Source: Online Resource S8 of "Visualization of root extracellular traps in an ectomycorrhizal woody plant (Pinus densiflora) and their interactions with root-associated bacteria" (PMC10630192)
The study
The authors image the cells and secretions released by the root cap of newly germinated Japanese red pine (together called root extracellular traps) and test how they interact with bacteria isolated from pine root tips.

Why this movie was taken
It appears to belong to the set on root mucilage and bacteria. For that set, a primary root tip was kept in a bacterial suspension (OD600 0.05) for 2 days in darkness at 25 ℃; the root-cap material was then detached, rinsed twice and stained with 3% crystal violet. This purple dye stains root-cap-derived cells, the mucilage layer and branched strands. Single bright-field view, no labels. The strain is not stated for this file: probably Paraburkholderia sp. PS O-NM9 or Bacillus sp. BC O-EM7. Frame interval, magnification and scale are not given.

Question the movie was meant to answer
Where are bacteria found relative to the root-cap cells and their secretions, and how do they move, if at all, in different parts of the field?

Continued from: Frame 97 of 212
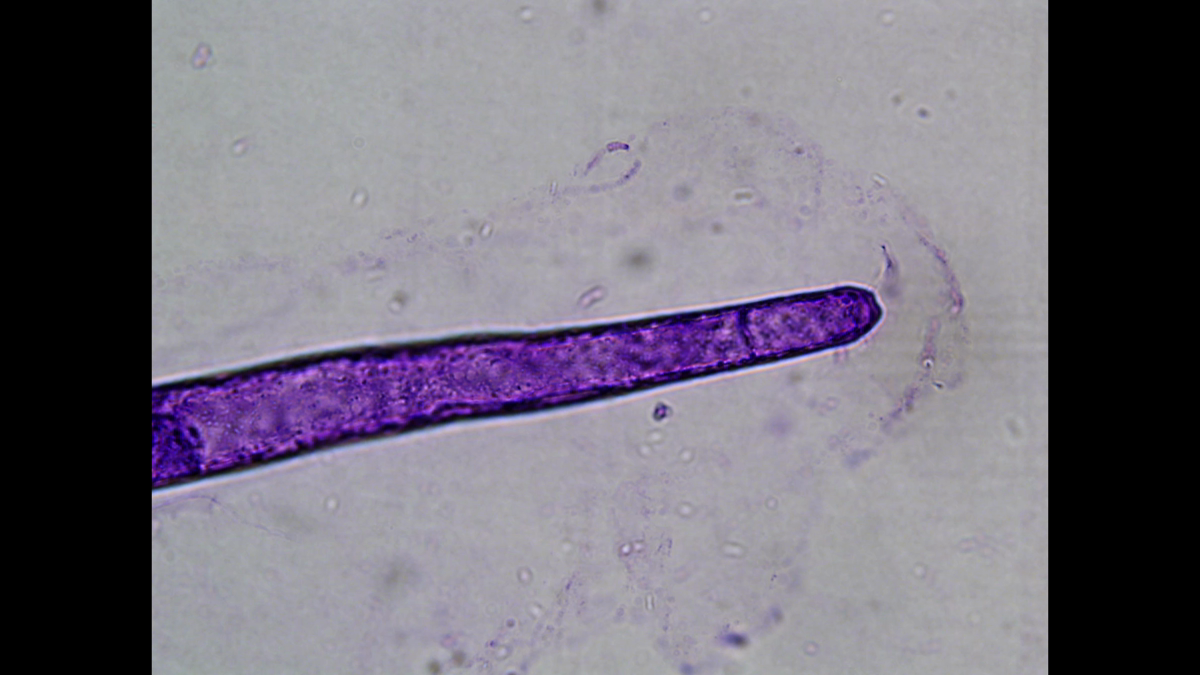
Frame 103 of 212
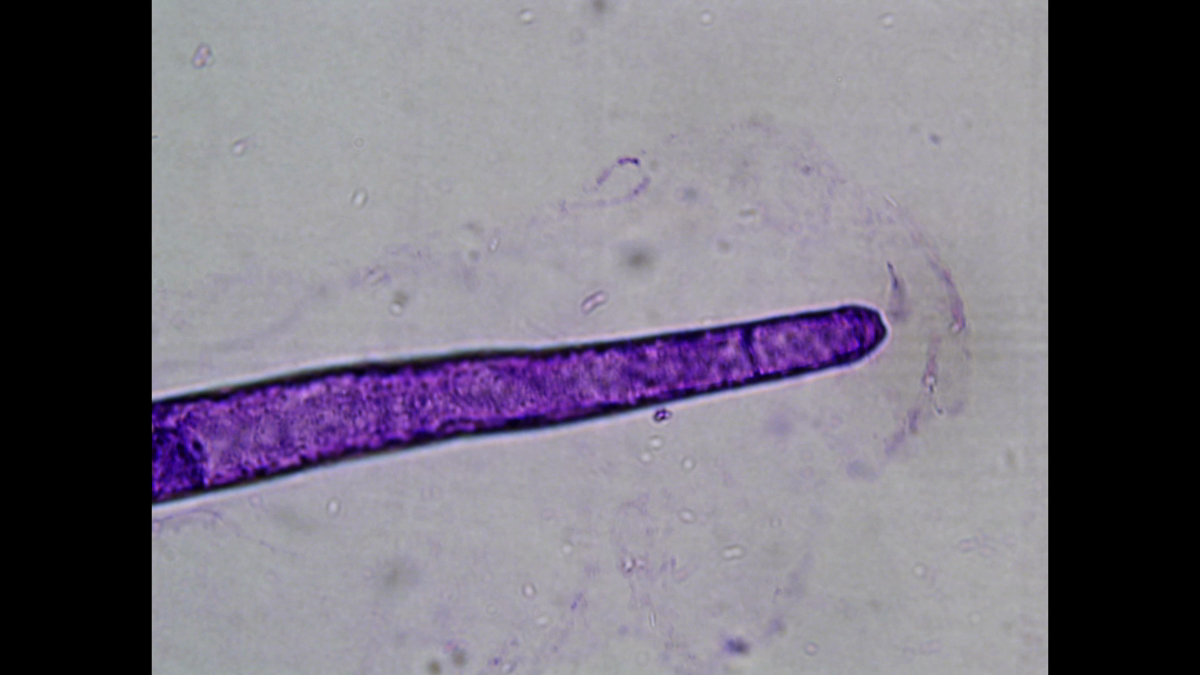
The root-cap strand and its mucilage give way to another external displacement, holding still for several frames and then shifting abruptly backward, so the apparent settling was again only a pause. The wall draws away from the rod above it, as in earlier reversals.

The mucilage moves as a soft, coupled mass. The spur beside the tip, the bodies between arch and strand and a rod on the farther margin travel nearly as far as the strand, while the loop again slides more along the strand's axis, consistent with shear. A few small bodies and stained patches below the strand also follow it, unlike the neighbouring slow rods, so gel may reach that side too, or these bodies lie at a depth with faster flow.

A dark body beyond the arch goes farther still. The one below the strand barely shifts as the wall reaches its edge, so close overlap still does not establish contact. No rod shows independent swimming.

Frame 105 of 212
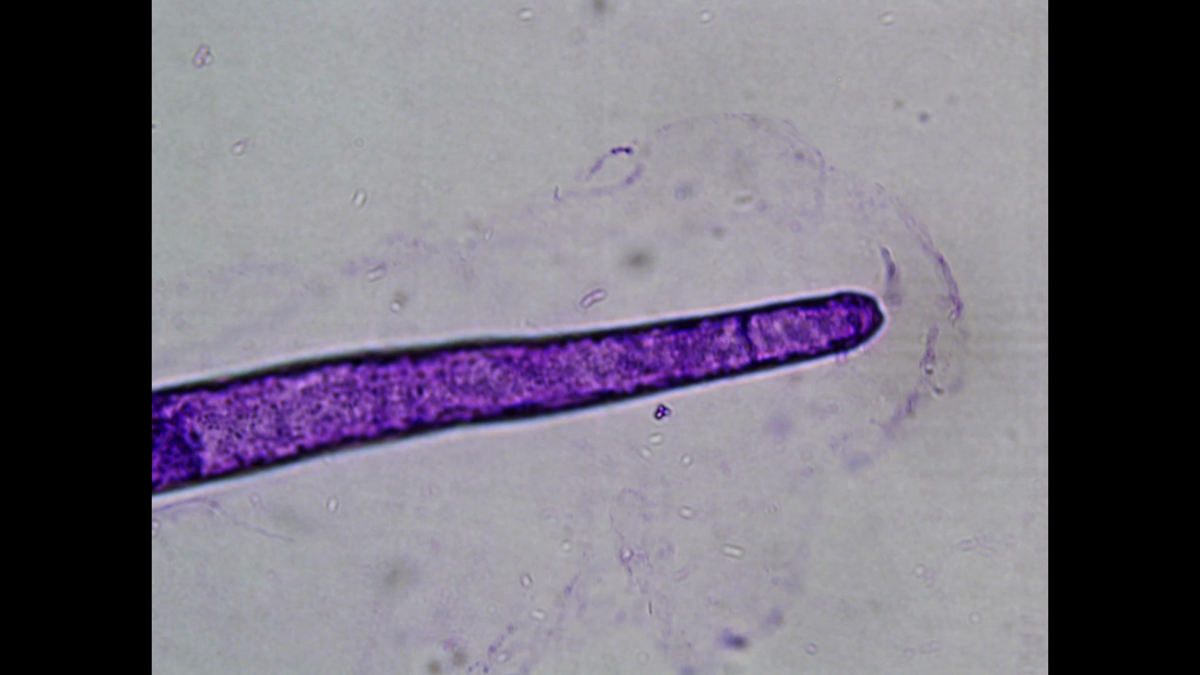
The root-cap strand and its mucilage are thrown sideways again in the direction of the first push, in one abrupt jump. The wall closes on the rod above it and pulls clear of the dark body below, which shifts only slightly. That body was therefore not firmly stuck to the wall; in better focus it looks like a small stained cluster, perhaps clumped bacteria or debris.

The spur, the loop and bodies inside the arch follow the strand, while the dark body beyond the arch goes farther, again fitting passive transport by fluid. The thread below the strand's far end also follows, so it is probably mucilage coupled to the cells.

Two rods on the farther margin behave differently: the one nearer the loop moves with the gel, while the other barely shifts as the stained film slides past. Overlap without firm attachment remains likely for the second. Neither swims visibly.

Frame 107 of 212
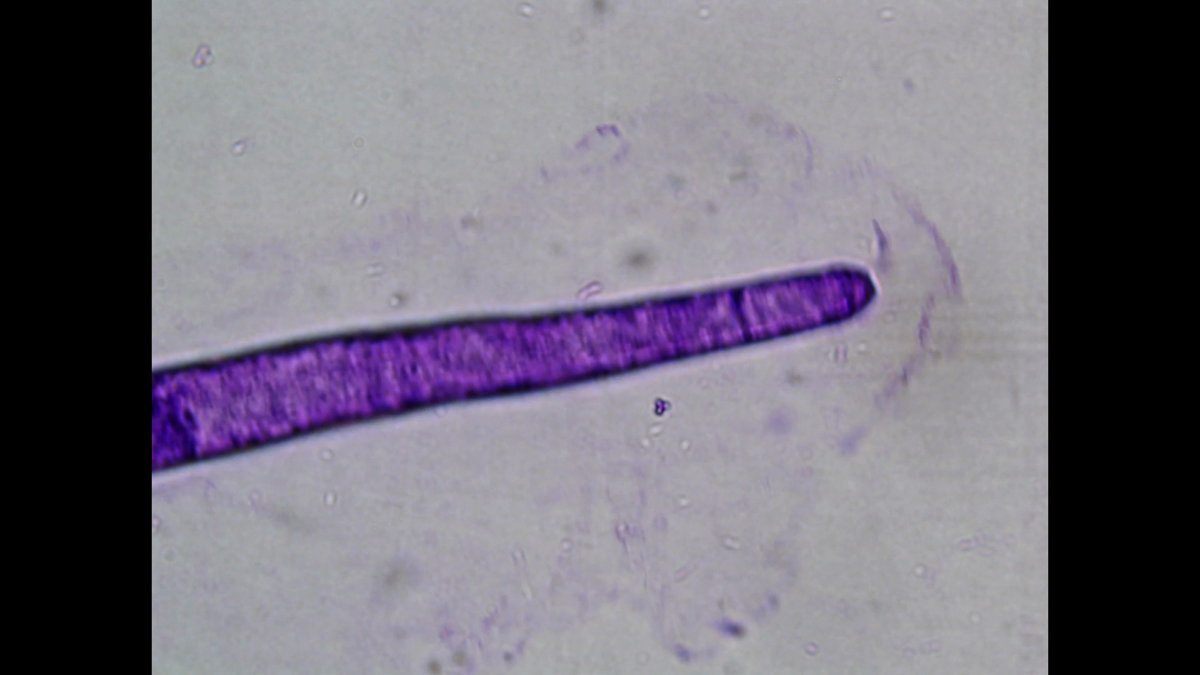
The root-cap strand and its mucilage keep travelling in the direction of the last push, so that jump was part of a longer displacement. Granules across the strand are smeared crosswise, along its direction of travel. That is blur from movement during exposure, not cytoplasmic streaming, and it suggests the strand was still moving when recorded.

The gel does not move as one block. The spur beside the tip keeps pace and the film ahead of the tip goes farther than the strand, while the loop moves less sideways but more along the strand's axis, and the stained patches far below the strand move only about half as far. Their shared direction suggests that mucilage also extends below the strand, shearing or partly anchored there.

One rod below the strand moves about as far as the nearby gel, as if embedded, while neighbouring rods shift much less. The wall closes further on the rod above it and uncovers the paired body below the tip again, supporting overlap in depth. The dark body beyond the arch also outruns the strand. No rod shows independent swimming.

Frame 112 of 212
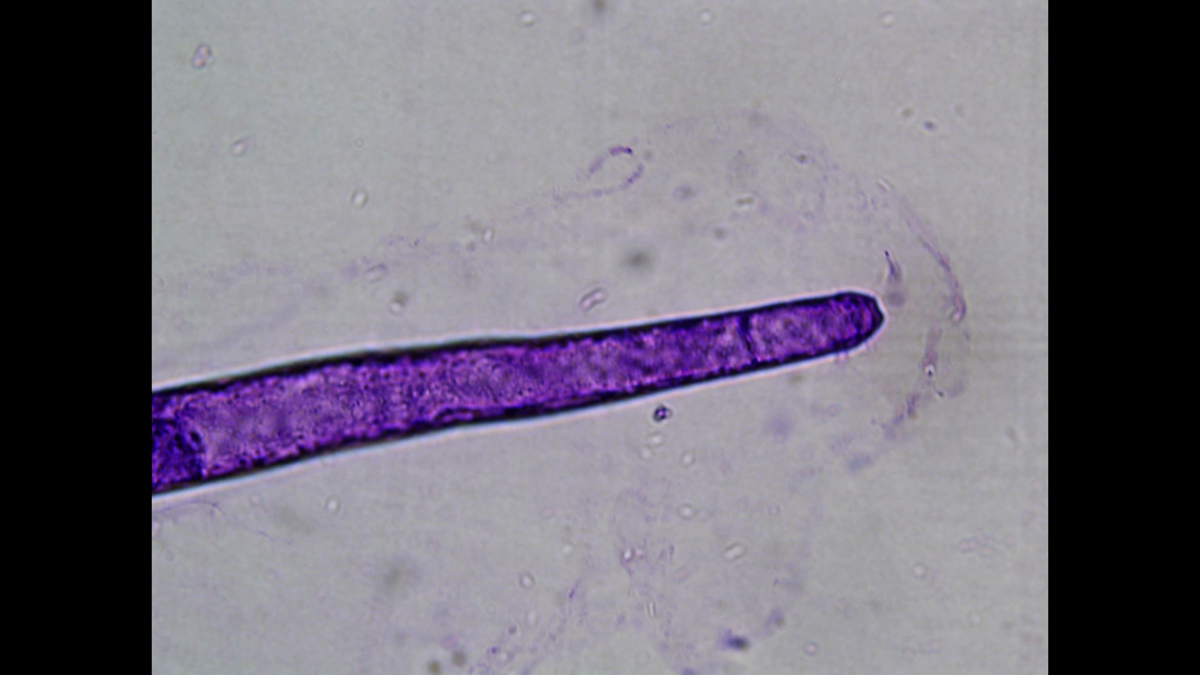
The root-cap strand and its mucilage reach the end of the last push and swing back. The strand creeps slightly farther forward, then reverses in successive shifts with no lasting pause, as fluid rocking to and fro would produce. Near the turning point, its crosswise smear gives way to sharp granules in an unchanged overall pattern, supporting motion blur over cytoplasmic streaming.

The mucilage again deforms: the spur keeps pace with the tip, the loop moves less sideways but farther along the strand's axis, and stained patches far below lag, consistent with shear or partial anchoring.

A small body on the farther margin travels with the gel, as if embedded. A neighbouring rod barely moves while the stained film slides across it, so overlap alone still does not show trapping. The dark body beyond the arch goes farthest, while the rod above the strand and the cluster below shift only slightly and distant bodies stay put. This repeated ranking still indicates passive transport, with no visible swimming.

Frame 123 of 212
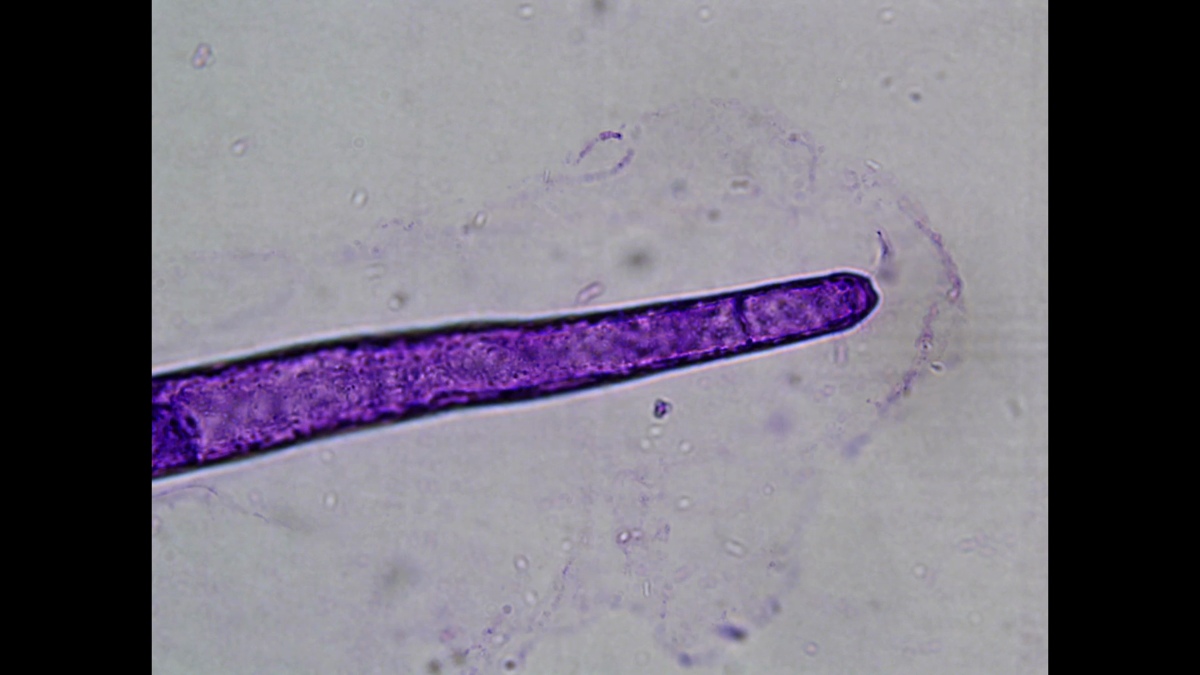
The root-cap strand and its mucilage are pushed once more in the direction of the first push, but not smoothly: they step forward, return all the way to where this push began, then advance again and farther. A full return between two advances fits rocking fluid better than a single push with gel recoil. The granules keep their arrangement, so the cells are carried passively.

The spur keeps pace with the tip and the facing margin slightly outruns it, while the loop again moves less sideways and more along the strand. Below the strand, stained patches follow about half the motion and an embedded-looking small rod nearly all of it. Faint beaded lines now link some lower patches, strengthening the case that mucilage extends there, perhaps with its own edge.

Bright bodies lying in the film ahead of the tip travel with it, as if held there, whereas a pale body between tip and film stays nearly in place as the strand uncovers it, so position within the outlined mucilage does not by itself show trapping. The rod above the strand and the cluster shift slightly, and the dark body beyond the arch goes farthest. None visibly swims.

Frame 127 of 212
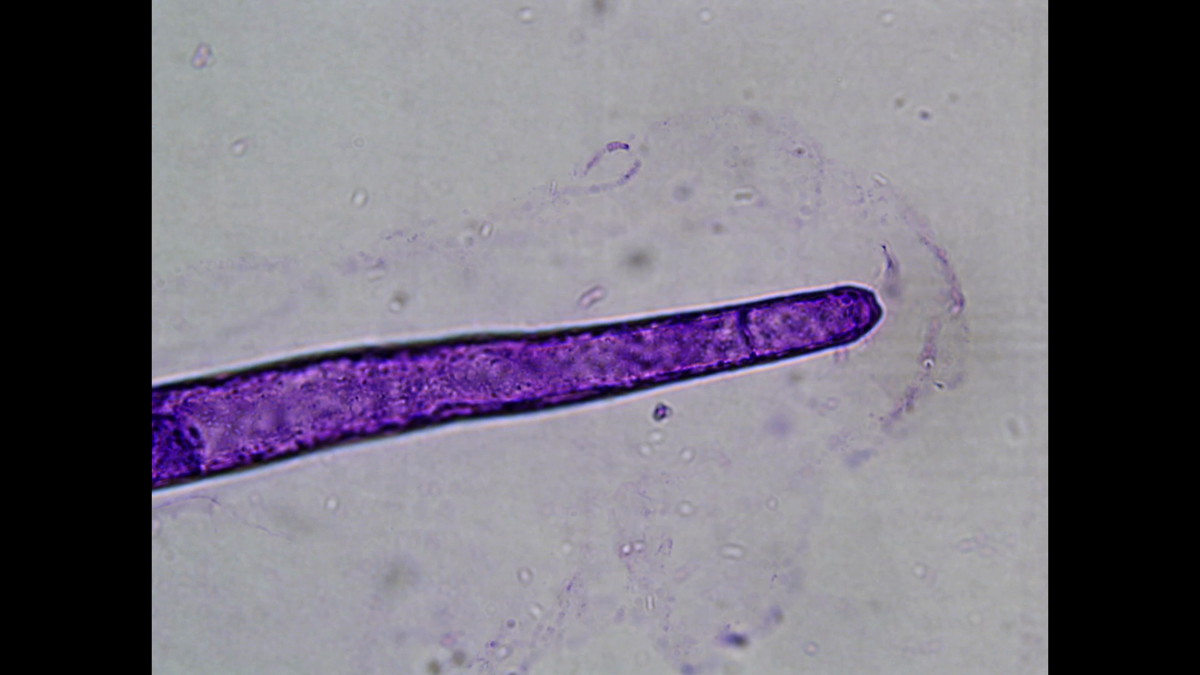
The root-cap strand and its mucilage swing back again, drawing away from the rod above, in two similar steps that return the strand almost exactly to where it lay at the start. The granules keep their arrangement, so fluid displacement or gel recoil still explains this better than any cellular or bacterial activity.

The spur and facing margin keep pace with the tip, while the loop again slides farther along the strand's axis. Stained patches far below move less, but a small rod among them travels about as far as the strand, supporting local embedding.

A refractile body beside the film ahead of the tip moves with it, so it is probably held there. Bodies in focus inside the arch follow the gel as well. The blurred dark body near the upper wall does not move at all and never sharpens, so it is probably dirt in the optics and tells us nothing about attachment. No rod visibly swims.

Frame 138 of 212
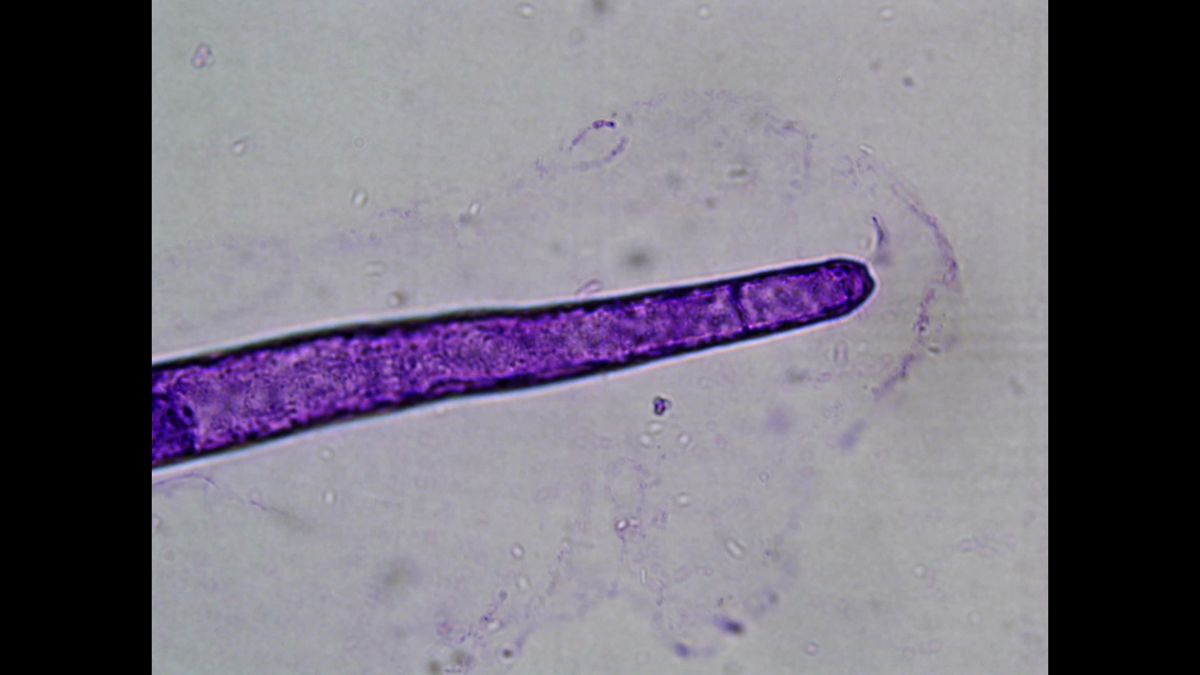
The root-cap strand and its mucilage are pushed forward again, but first they hold still and slip a little farther back. The granules smear crosswise during movement and sharpen again in the same arrangement, so the cells are still carried passively by rocking fluid.

The spur, and a rod and a dark body inside the arch, travel nearly as far as the tip and the film facing it goes farther, while the loop again slides farther along the strand's axis. The dark body beyond the arch moves about as far as that film, ahead of the strand. Below the strand, lower patches move about half as far along a faint beaded line, probably another mucilage edge.

The turning rod below the strand barely changes position but swings from nearly horizontal to oblique as the push arrives. It is probably loosely tethered or free to pivot near the glass, turned by shear, though Brownian motion may contribute. Rotation without travel is not evidence of swimming, but it shows that not every slow rod is rigidly fixed.

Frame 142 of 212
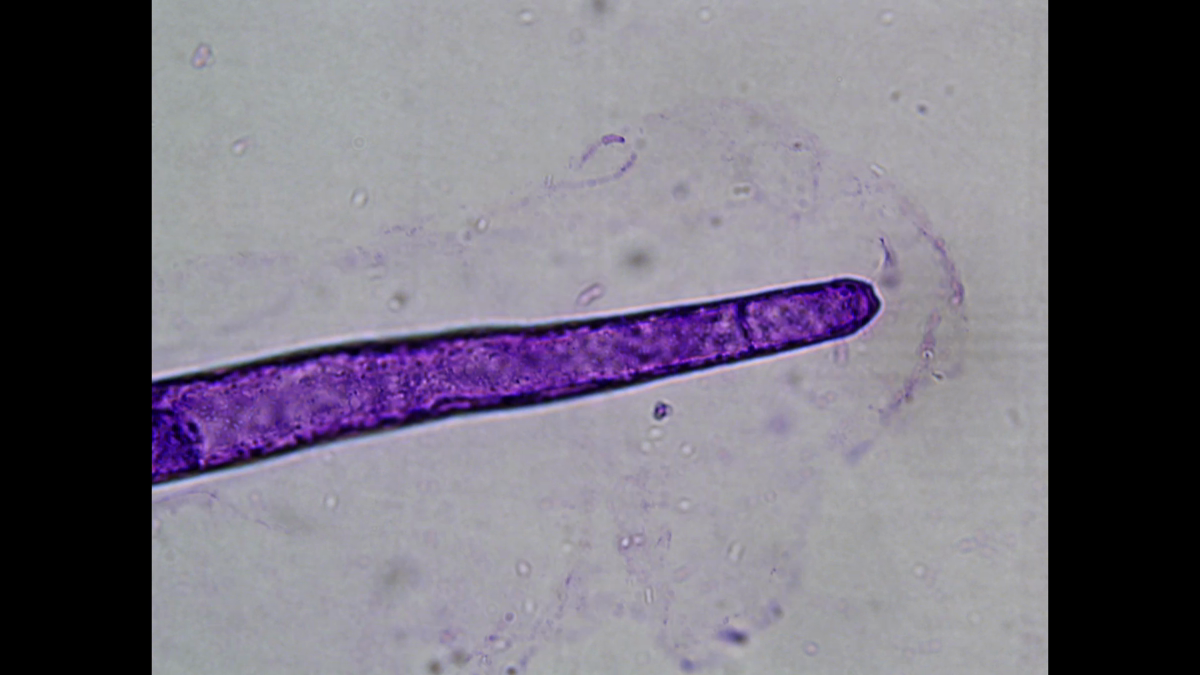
The root-cap strand and its mucilage swing back again, away from the rod above, in a larger step and then a smaller one. Fluid still rocking to and fro, with the gel relaxing behind it, remains the best explanation; the granules keep their arrangement throughout.

The spur, the facing margin and bodies inside the arch travel about as far as the tip, while the loop again slides farther along the strand's axis. The refractile body beside the film also follows, making loose entrapment there more credible. Below the strand, two small rods move with the gel, but the cluster and the paired body barely shift as the wall approaches them, keeping the mixed ranking.

The pivoting rod below swings through horizontal and ends steep, tilted the opposite way, almost in place. Its large turn comes with the reversal of the strand, so loose tethering near the glass and rotation by flow are likelier than swimming.

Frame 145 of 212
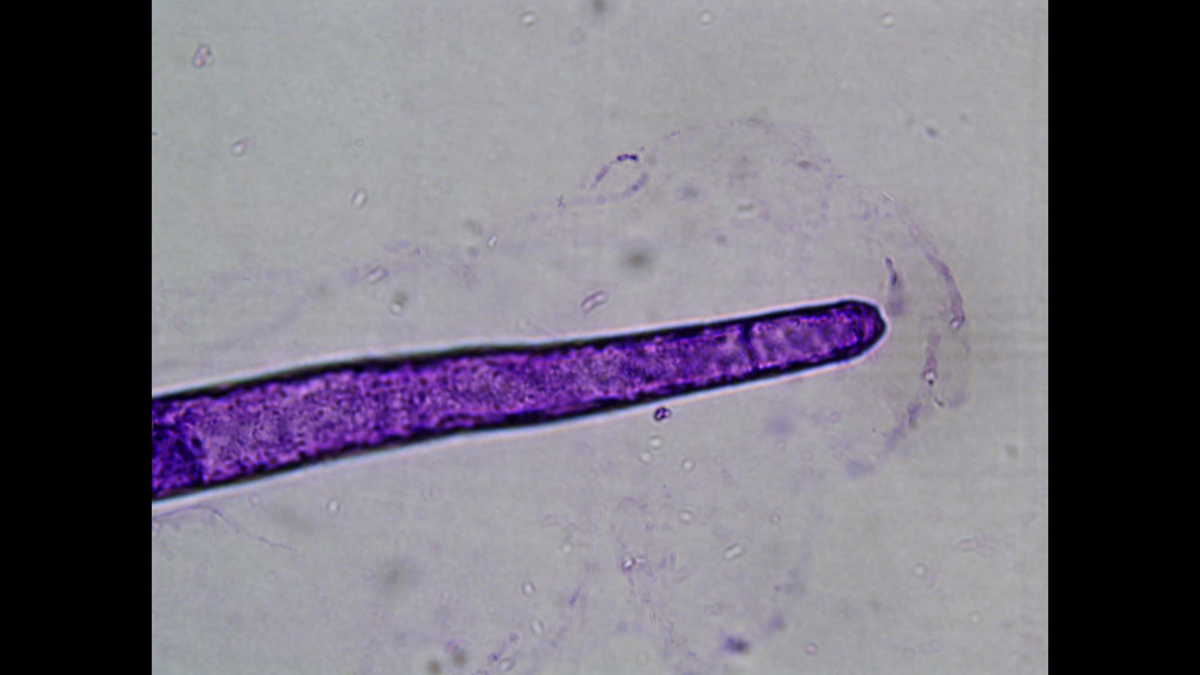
The root-cap strand and its mucilage carry on in the direction of the last reversal, so frame 142 lay midway through a longer backward displacement. They take a larger step, then a smaller one, and pass well beyond their starting place. The granules smear crosswise during the larger step and sharpen again in much the same pattern, so rocking fluid still carries the cells passively.

The spur and facing margin keep pace with the tip, while the loop again slides farther along the strand's axis. A small rod on the farther margin and the refractile body ahead of the tip follow the gel, supporting entrapment. Below the strand, the fine thread follows and the farthest stained patches move less, as in a sheared or partly anchored gel.

The cluster barely shifts as the wall reaches it. The pivoting rod turns to a shallower angle almost in place, so rocking shear on a loose tether is likelier than swimming. None visibly swims.

